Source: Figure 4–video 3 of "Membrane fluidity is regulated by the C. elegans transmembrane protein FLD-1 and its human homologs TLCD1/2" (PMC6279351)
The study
The authors study the worm protein FLD-1 and its human relatives TLCD1 and TLCD2. They remove these proteins, challenge worms or cells with saturated fat, and measure membrane fluidity and lipid composition.

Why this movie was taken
It is one of three example movies of fluorescence recovery after photobleaching (FRAP) in HEK293 human cells. Here the cells were treated with siRNA against TLCD2 and grown in 400 µM palmitic acid, a saturated fatty acid, for 24 h in serum-free medium. The companion movies show non-target siRNA cells with and without palmitic acid. Green is BODIPY 500/510 C1,C12, a fluorescent fatty acid that labels cell membranes. Single panel, live confocal imaging at 37°C, 40X water objective, 256 × 256 pixels. At least ten images were taken before a region was bleached with the 488 nm laser; recovery was then followed for 25 s. The yellow circle presumably marks the bleached region, but the paper does not say so. No clock or scale bar; frame interval not stated.

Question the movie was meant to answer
How does the fluorescence in the bleached region change over time in these cells?

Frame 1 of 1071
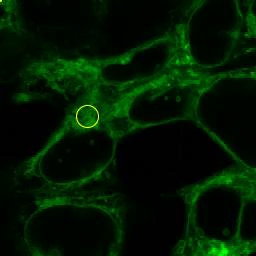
These HEK293 cells have taken BODIPY C12, a fluorescent fatty acid, into their internal membranes. The label fills the cytoplasm as a dense, partly reticular haze and draws a thin rim around large, oval, unlabelled nuclei, a pattern that probably reflects endoplasmic reticulum continuous with the nuclear envelope, with other organelles contributing. Few bright round bodies stand out, so in this plane most of the probe seems to lie in membranes rather than in large lipid droplets.

Lipids in a fluid bilayer constantly exchange places by lateral diffusion. Straight, saturated palmitate chains pack tightly, and in other HEK293 experiments 400 µM palmitate slows the recovery of this same probe (PMC5607217); unsaturated chains, with their kinks, loosen the packing. These cells have had 24 h of palmitate together with TLCD2 knockdown, so the experiment asks how mobile their membrane lipids remain. Bleaching destroys local fluorescence without removing the lipids, and recovery then depends on unbleached probe moving in from connected membrane.

The circle encloses one of this cell's most membrane-rich patches of cytoplasm, beside its nucleus and about a third brighter than the cell's flank. Recovery should therefore be judged against the patch's own starting level rather than against its surroundings. No bleach is apparent yet, and a single frame cannot reveal fluidity; that needs the recovery's speed and extent, compared with the control cells.

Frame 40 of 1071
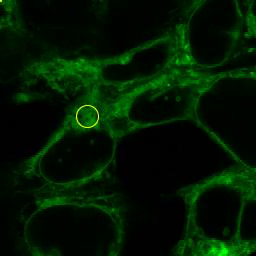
The membranes remain at steady state and no bleach has happened yet: the circled cytoplasm holds its high BODIPY C12 signal to within about 1%, and the reticular cytoplasm and nuclear rims hold their shape. This steadiness says nothing about whether the lipids are moving. In a fluid membrane, labelled lipids leave the circle as fast as others enter, so diffusion at equilibrium is invisible until a bleach makes one patch distinguishable. The stable baseline does show that the cells are not drifting and that this short spell of imaging causes almost no fading, so a sudden drop confined to the circle could be attributed to the bleach.

A few faint spots and a small ring inside the nuclei also stay in place. They are probably folds of the nuclear envelope cut in cross-section, although lipid droplets within the nucleus are possible; their persistence rules out random noise.

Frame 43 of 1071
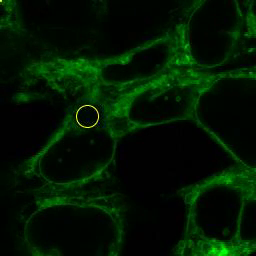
The laser has now destroyed the BODIPY C12 fluorescence in one patch of cytoplasm beside the nucleus, which confirms that the circle marks the bleached region. Its signal falls almost to background, while the nuclear rim farther away and the neighbouring cells keep theirs. The membrane there is presumably still intact, with its lipids in place but carrying dead fluorophore, so the patch is dark in label only.

The loss extends beyond the circle, with cytoplasm on all sides, including the strip against the nucleus, dimmer than before. Some of this halo probably comes from exchange during the bleach, as bleached lipids moved out and intact ones entered and were bleached in turn. Stray laser light at the edge would look similar, so the halo alone does not prove mobility.

The cell now has a steep gradient of intact probe between the patch and the bright membranes around it. Net diffusion should carry probe inward, but no refilling is visible yet.

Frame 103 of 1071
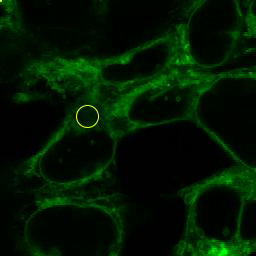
Intact BODIPY C12 has begun to diffuse back into the bleached membranes. The circled cytoplasm has risen gradually from near-black to a faint haze, still far below its pre-bleach level. The inner edge of the dark zone is softening too, and the nearest bright cytoplasm, above the patch and along the cell's flank, looks slightly dimmer. That pairing is what two-way exchange predicts, with fluorescent lipids entering while bleached ones leave.

The haze is diffuse, no bright organelle moves in, and the nuclear rims and reticulum keep their positions. Molecules are therefore probably spreading through, or between, stationary membranes. The fluorophore regaining its own emission could add a little, but would not explain the dimming nearby.

At least part of the probe is mobile despite palmitate and TLCD2 knockdown. If the 25 s recovery fills the remaining frames, only about 1.5 s has passed, too early to judge its rate or final extent.

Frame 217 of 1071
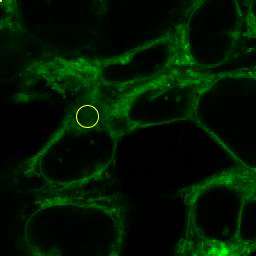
Intact BODIPY C12 keeps flowing into the bleached membranes, and the recovered share has roughly doubled, from about 20% to nearly 40% of the signal the bleach removed. The circled cytoplasm is still well below its starting level. No sudden step or arriving organelle accounts for the gain, and the reticulum and nuclear rims stay in place, so molecular exchange through nearly stationary membranes still fits best.

The deficit is also travelling outward. The halo right beside the circle is refilling, while cytoplasm two to three circle radii from its centre, which the bleach itself barely touched, has lost about a tenth of its signal. Bleached lipids are probably spreading into it as intact ones leave. Stray light during the bleach could make an immediate halo, but not one that widens afterwards, so this is the clearest sign so far that the probe moves.

Refilling should slow from here, because the depleted surroundings weaken the gradient feeding the centre and replacement probe must come from farther away. On the same timing assumption, about 4 s have passed since the bleach, and whether the remaining deficit reflects slow exchange or an immobile fraction cannot yet be told.

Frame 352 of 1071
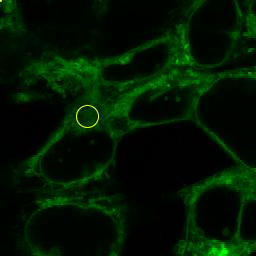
The bleached membranes are still gaining intact BODIPY C12, but more slowly: over this longer interval the recovered share climbs from nearly 40% to just under half of the signal the bleach removed. The patch blends more with the dim zone around it, partly because that zone is still refilling too. A slowing rise is what diffusion predicts, because each incoming molecule flattens the gradient that drives the next ones in.

The bright cytoplasm beside the patch, which wraps a different nucleus, may be one of the sources. Its side facing the patch has lost about 17% of its starting signal, against about 5% for the field as a whole, and its once steep edge is blunter. That fits intact probe passing from it toward the patch, either because its membranes belong to the same cell or because some probe crosses between touching cells; overlap of two cells in depth, or a small local shift, could look similar. Its different nucleus therefore does not show that it is cut off from the patch.

On the same timing assumption, about 7.5 s have passed, and recovery remains partial.

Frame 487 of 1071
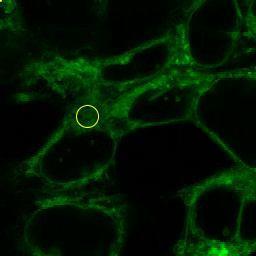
The bleached membranes are entering a slow phase of recovery, but they are still refilling. Over roughly another 3 s on the same timing assumption (about 11 s after the bleach), the circled cytoplasm gains a small amount of BODIPY C12 signal, clearly above the flicker between frames. Gentle fading of the whole field, now about 7% below its start, hides part of the gain; allowing for it, the recovered share rises from about 49% to 54%.

The patch now looks about as bright as its halo, yet the two are not equally recovered. The patch began brighter, and it holds only about 60% of its own starting signal after allowing for fading, whereas the cytoplasm just outside holds 80 to 90%. A gradient in the share of intact probe therefore remains across the edge of the circle while net refilling slows. A reduced pool of probe alone would tend to leave patch and halo evenly depleted. Slow lipid diffusion, winding routes or probe held in poorly connected organelles inside the patch could each sustain the difference, and this movie alone cannot separate them.

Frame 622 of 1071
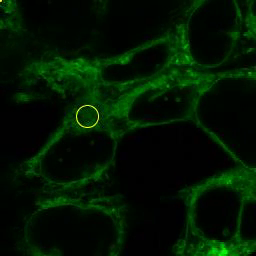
The bleached membranes are now close to a plateau. Over about 3 s more (roughly 14 s after the bleach, on the same timing assumption), the circled cytoplasm gains only a little BODIPY C12 signal. Imaging itself is slowly fading the probe, leaving the field about 8% below its starting level, so part of the real refilling is masked; allowing for that, the recovered share edges up from about 54% to 57%.

A plateau need not mean equilibrium. The patch still holds a clearly smaller share of its starting signal than the cytoplasm just outside the circle, along the flank or beyond the nucleus, so intact probe remains unevenly distributed while little net flow reaches the circle. Long-range exchange may be very slow, or part of the probe may sit in membranes that hardly exchange. In other cells, endoplasmic reticulum rich in saturated lipids can form solid-like domains with reduced mobility, seen mainly on cooling (PMC13081923, a preprint), but nothing here identifies such domains, and only comparison with the control cells could link the deficit to the treatment.

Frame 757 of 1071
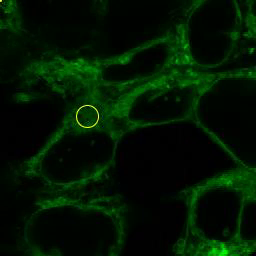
The bleached membranes stay near their plateau. Over about 3 s more (roughly 17 s after the bleach, on the same timing assumption), the circled cytoplasm gains no BODIPY C12 signal beyond the flicker between frames. Because the field has faded slightly meanwhile, holding level implies that a little intact probe still arrives, but the net gain is at most about 1% of the signal the bleach removed.

The patch and its halo again look alike in brightness, but the patch has regained a smaller share of its own starting level. How the probe travels remains open. A free fatty acid can leave one bilayer and enter another, whereas one built into a phospholipid is largely confined to membranes that are connected. In this laboratory's HEK293 protocol the stain is applied for only 10 min (PMC6901333), and in other human cells BODIPY C12 appears in phospholipids and neutral lipids within 30 min (PMC4849650), so both forms may be present. The early recovery could therefore combine lateral diffusion along connected membranes with hops between them.

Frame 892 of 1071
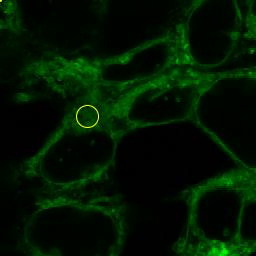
The bleached membranes remain near their plateau, with only a slight further gain. Over about 3 s more (roughly 21 s after the bleach, on the same timing assumption), the circled cytoplasm rises by about 1 to 2% of its pre-bleach BODIPY C12 signal, too little to notice by eye but above the flicker between frames. Allowing for field fading of about 9%, the recovered share is now about 60%.

This slow creep shows that the exchange which partly refilled the patch in the first seconds has almost run down without stopping, and that no second large supply follows. Vesicle traffic, organelle movement and new lipid synthesis could all eventually bring intact probe, but they generally act over longer times, and here the reticulum and nuclear rims have shifted very little. The early rise therefore carries most of the information about mobility. The level reached is harder to read as an immobile fraction, because it also depends on how much of this cell's probe the bleach destroyed.

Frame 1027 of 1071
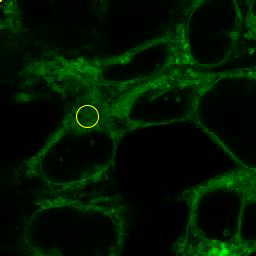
The bleached membranes did not visibly change over about 3 s more (roughly 24 s after the bleach, on the same timing assumption). The circled cytoplasm holds about 58% of its starting BODIPY C12 signal, with any further gain lost in the flicker between frames and in slow fading of the field.

With the recovery nearly over, its shape is clear: about four fifths of the refilling came within the first 7.5 s, and half of it within roughly 2.3 s, or 2.8 s after allowing for fading. The exchange that did occur was therefore fairly quick, while about 40% of the lost signal never returned. These two features can have different causes. Bilayer packing mainly sets how fast mobile probe moves, whereas probe loss and poor membrane connections can limit how far recovery goes. In other HEK293 experiments with this probe, the half-time averaged about 2.3 s without palmitate and 3.3 to 3.6 s with 400 µM palmitate (PMC5607217). This cell lies nearer the unstressed value, which would fit TLCD2 knockdown offsetting the rigidifying effect, perhaps through more unsaturated phospholipids, but one cell cannot establish it.

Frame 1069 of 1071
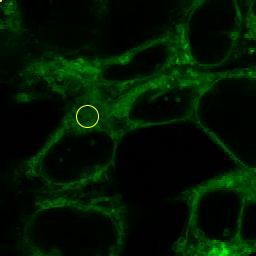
The bleached membranes did not visibly change over this last second or so, and the movie ends with recovery partial. About 25 s after the bleach on the same timing assumption, the patch has regained about 53% of the BODIPY C12 signal it lost, or about 60% after allowing for fading of the field. It looks as bright as its halo only because it began brighter; the cytoplasm just outside the circle holds some 85 to 95% of its own starting signal after the same allowance, so intact probe is still unevenly spread through this cell.

The bleached cell shows no blebbing, rounding or retraction, and its nuclear outline and reticular cytoplasm nearly keep their form. Gross laser injury is therefore unlikely to explain the low plateau, although subtler damage, such as local lipid oxidation or broken membrane connections, would be invisible here.

The companion movies place this cell. The non-target cell without palmitate recovers almost identically, to about 60% with a half-time near 2.7 s, whereas the non-target cell with palmitate reaches only about 44%, needs over 6 s for half of that and is still rising. With one cell each, and a shallower bleach in the palmitate control, this suggests rather than proves that lipids stay more mobile when TLCD2 is depleted.

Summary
These HEK293 cells, depleted of TLCD2 and fed palmitate for 24 h, hold BODIPY C12 in cytoplasmic membranes, probably mainly endoplasmic reticulum, and in nuclear rims. Lipids in a fluid bilayer swap places constantly, but this shows only once one patch loses its fluorescence. The circled membranes, among the brightest in their cell, kept a steady signal until the laser destroyed about 90% of it between frames 40 and 43, also dimming the cytoplasm around them. Intact probe then entered while the deficit spread outward to two or three circle radii from the centre, and the reticulum largely held its place, which fits molecular exchange better than organelle movement. If the 25 s recovery fills the remaining frames, the patch had regained about 20% of its lost signal by 1.5 s (frame 103), nearly 40% by 4 s (frame 217), 49% by 7.5 s (frame 352) and 54% by 11 s (frame 487), allowing for slow fading of the whole field. It then crept to about 60% by 21 s (frame 892) and stayed there. At the end it looked like its halo but had recovered a smaller share of its own starting level.

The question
BODIPY C12 fluorescence in the bleached region falls abruptly from its steady baseline to about a tenth, rises over the first seconds, slows, and levels off below its starting level. Frames 1 and 40 show the baseline, 43 the loss, 103 to 352 the main rise, 487 to 892 a slow creep, and 892 to 1069 the plateau. Half of the final recovery is reached in about 2.3 s, or 2.8 s allowing for fading. The time scale is inferred, but about ten distinct images before the bleach and published half-times of 2 to 4 s (PMC5607217) agree with it. In the companion movies, the non-target cell without palmitate recovers almost identically (about 60%, half-time near 2.7 s), while the non-target cell with palmitate reaches about 44%, with half of that taking over 6 s. This fits TLCD2 knockdown preserving fluidity, but each movie shows one cell, bleach depth differs, and the low plateau mixes probe destroyed by the bleach with any immobile probe. Measured curves from many cells are needed.

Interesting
1. Small spots inside nuclear outlines persist throughout, and one small ring turns into a solid-looking spot by about frame 487. They could be nuclear-envelope folds or nuclear lipid droplets; the ring's change could be a slight shift through the focal plane. I am confident they are real, but not what they are. Z-stacks with a lamin label and a neutral-lipid dye would separate these, and untreated cells would test whether palmitate matters.

2. The bright cytoplasm beside the bleached patch, around a different nucleus, dims on its near side within the first seconds and its edge becomes blunter. It may share membranes with the bleached cell, pass some probe to it, or overlap it in depth. I am moderately sure of the dimming, less sure of the cause. A plasma-membrane marker would show the cell boundary, and lipid extraction with chromatography would show how much probe is still a free fatty acid.

3. One unbleached cell holds a compact, very bright mass near its nucleus, with small ring-like bodies beside it that shift and change outline. The mass could be Golgi, stacked endoplasmic reticulum or clustered vesicles; I cannot say which. Organelle markers would identify it, and bleaching it separately would test whether its lipids are less mobile.

